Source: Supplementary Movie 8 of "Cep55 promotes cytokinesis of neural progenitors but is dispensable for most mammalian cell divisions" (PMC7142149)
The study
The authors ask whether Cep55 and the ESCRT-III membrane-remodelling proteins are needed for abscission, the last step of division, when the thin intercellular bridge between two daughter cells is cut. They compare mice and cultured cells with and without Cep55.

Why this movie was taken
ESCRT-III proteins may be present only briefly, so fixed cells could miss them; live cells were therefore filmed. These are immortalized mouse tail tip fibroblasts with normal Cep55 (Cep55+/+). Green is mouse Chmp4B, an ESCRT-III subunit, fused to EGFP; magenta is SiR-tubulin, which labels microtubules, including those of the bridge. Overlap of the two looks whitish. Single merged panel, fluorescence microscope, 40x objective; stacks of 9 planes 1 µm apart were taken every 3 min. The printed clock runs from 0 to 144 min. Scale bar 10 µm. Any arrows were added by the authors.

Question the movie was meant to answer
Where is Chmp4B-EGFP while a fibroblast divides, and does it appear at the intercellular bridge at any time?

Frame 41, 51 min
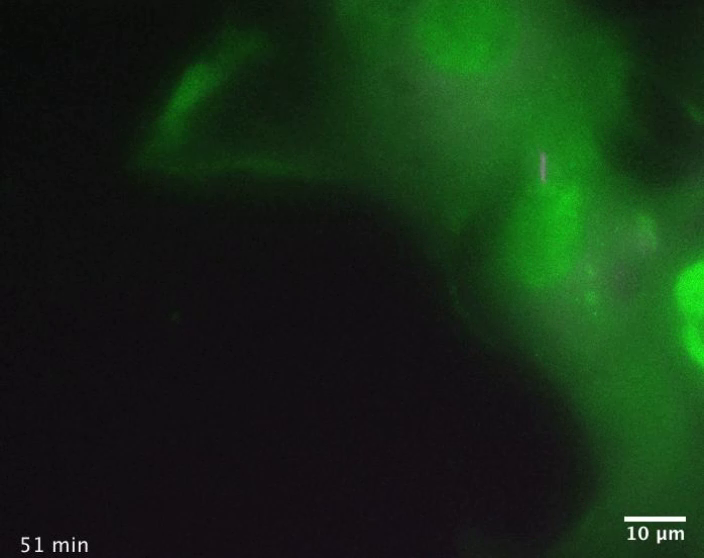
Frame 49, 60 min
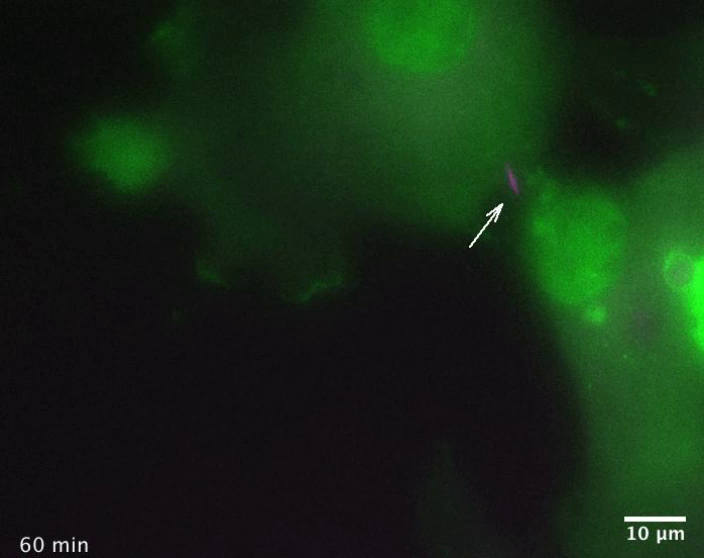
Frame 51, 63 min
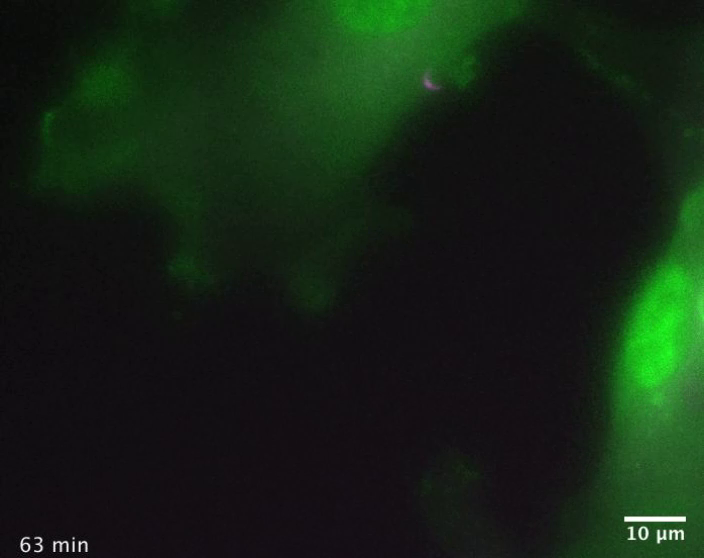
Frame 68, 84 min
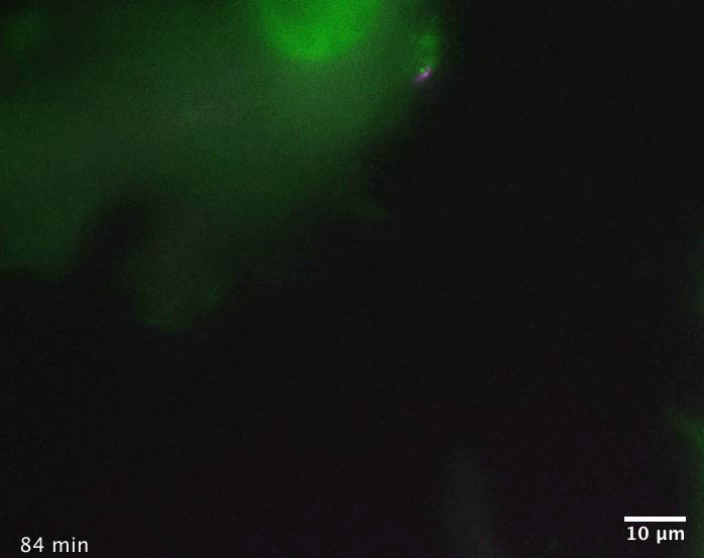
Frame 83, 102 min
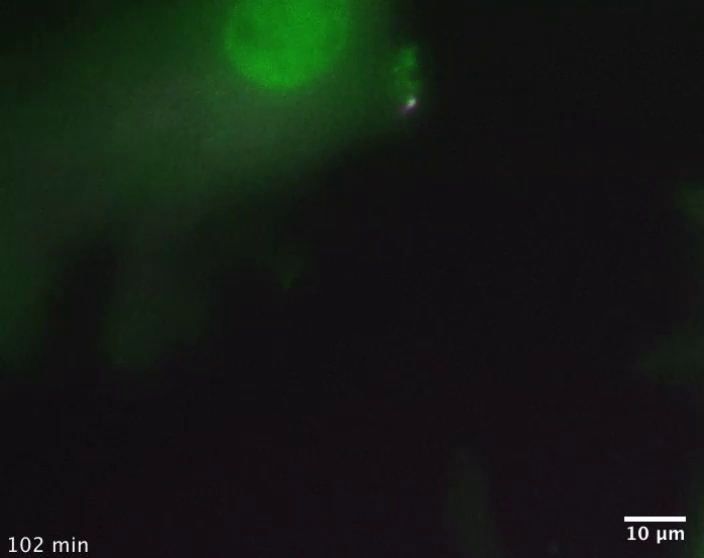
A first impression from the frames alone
Chmp4B assembles soon after the bridge goes slack, so release of tension may be the trigger. Seen: the rod is straight and has no Chmp4B focus at 60 min. Between 60 and 63 min the daughters recoil and the rod curls. No clear focus shows through 69 min; one stands out at 72 min and peaks at 78-81 min. The order is therefore stretched bridge, recoil, slack rod, then Chmp4B about 9-12 min later. Established: in cultured human cells, releasing tension in the bridge has been reported to induce ESCRT-III assembly and abscission. Inference: traction may have held assembly off, and either partial detachment or a break then allowed it. That would explain recruitment after the apparent cut without supposing that Chmp4B made it. A pre-set timer about an hour after furrowing, or assembly triggered by membrane damage, fits equally well. One cell cannot show cause.

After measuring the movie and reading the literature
Scission protein gathers after the bridge lets go
In one dividing mouse fibroblast the membrane-cutting protein Chmp4B collects on the leftover bridge within about ten minutes of the two daughters springing apart, but a second cell from the same study collects it while its bridge is still being pulled longer, so slackening is not needed in every cell.

When a fibroblast divides, its daughters crawl apart while joined by a thin bridge packed with microtubules. The first reader noticed that in this cell Chmp4B appears only after the bridge goes slack, and suggested that loss of tension might be the trigger. No test here can show cause: there is no controlled release, no Cep55 or membrane marker, and each film is one cell.

The order is real in this cell. The microtubule rod is straight and carries no measurable focus from 42 to 60 min; a synthetic spot weaker than the later focus would have been detected at 48-60 min, though a very faint one would not. Between 60 and 63 min the rod moves about 21 µm and curls while the second daughter withdraws, with negligible drift. A clear focus follows at 72 min, with possible weak signal at 63 and 69. Part of the sudden look at 72 min is the rod becoming compact, but green rises more than tubulin. One detail is wrong: the focus does not peak at 78-81 min; it persists to the end and is brightest there.

The trigger idea does less well. Neither of two other wild-type films clearly repeats the order. In Movie 7 the focus appears on a straight, very long bridge and grows while the daughters are still moving apart, from roughly 107 to 125 µm. Movie 10 is mixed: a faint focus is present at about 54 min, before separation peaks at 63 min, but most growth coincides with the daughters' approach. In Movie 9, without Cep55, the rod recoils and no Chmp4B follows. So slackening is not required in at least one cell, though it may help. A fixed timer also fits poorly: onset comes 51-60 min after furrowing here and about 87-93 min in Movie 7.

The account I prefer, at about even odds, is that Chmp4B comes to a Cep55-competent midbody on a variable schedule, and traction sometimes separates the cells first. A resealing response is possible and untested.

The source paper already reports the behaviour: Chmp4B arrives before abscission in 9 of 25 wild-type cells, after it in 8 and never in 8, and this movie is its example of the second class. Fixed cells show Chmp4B only with Cep55. It does not time onset against recoil. The tension trigger was described in HeLa cells in 2013, as summarised in an open review, which adds that it may not hold for migratory cells.

Verdict: the sequence is real and already published as a class; the tension trigger is not supported as a requirement.

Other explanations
1. Slackening triggers or speeds assembly (about 30% that it contributed in this cell; as a requirement it fails in 1 of 2 other wild-type movies). FOR: 0-12 min delay here; in movie 10 the core ratio grows from about 0.4 to 0.86 as the daughters approach from 319 to about 258 px; HeLa precedent, CHMP4B polymerizing within about 10 min of a bent bridge. AGAINST: movie 7 assembles while stretching; in movie 10 the first signal precedes approach; HeLa bridges cut before ESCRT-III arrived recruited it only transiently, whereas here it lasts at least 70 min.
2. Wound or resealing response at the torn end (about 15%). FOR: authors place such recruitment 'before the ICB was resealed'; ESCRT-III in wound repair is known (abstracts only). AGAINST: focus sits on the tubulin rod and persists over an hour; no damage marker; the Cep55-/- cell that recoiled shows none (1 cell; paper 0 of 23 and 0 of 19).
3. Optical: end-on rod, or bright cytoplasm leaving and revealing an existing focus (below 5%). FOR: compact rod at 72 min; a very faint focus would be missed. AGAINST: spike-in test and green/magenta rising more than tenfold.

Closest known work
Nearest: PMC7142149 (source; opened by passages and figures): same movie and same order. Left over: the recoil-to-onset delay, persistence for at least 70 min, and the comparison with separation in movies 7 and 10.
PMC9730121 (review, opened by passages), describing Lafaurie-Janvore et al. 2013 (Science; original not in the open library and not opened): in HeLa, tension release precedes abscission by 10-15 min, a bent bridge is followed by CHMP4B polymerization within 10 min, and ablation before ESCRT-III recruitment gives only transient recruitment. Same: slack bridge then CHMP4B in about 10 min. Differs: HeLa, bridge not yet cut, cone beside an already loaded midbody. The review says tension inhibition may not apply to migratory cells and cites the source paper's movies for possible rupture.
PMC5823655 (opened by passages): human fibroblasts can separate by tension rupture without ESCRT. Same: traction-driven separation. Differs: no later CHMP4B recruitment in the passages read.

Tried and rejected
Masking by bright cytoplasm, tested by spike-in: rejected for 48-60 min at the strength seen at 72 min. Stage drift at recoil: below 0.3 px. Pure end-on geometry: rejected, since green/magenta keeps rising. 'Peak at 78-81 min': rejected. Fixed timer after furrowing: weakened, 51-60 against about 87-93 min. Automatic rod tracking in movies 7 and 9 locked onto fixed bright pixels (675,543 and 259,767) and was replaced by hand-seeded measurements; only the distance readings of a check were kept. Looked for the original HeLa paper in the open library: not found.

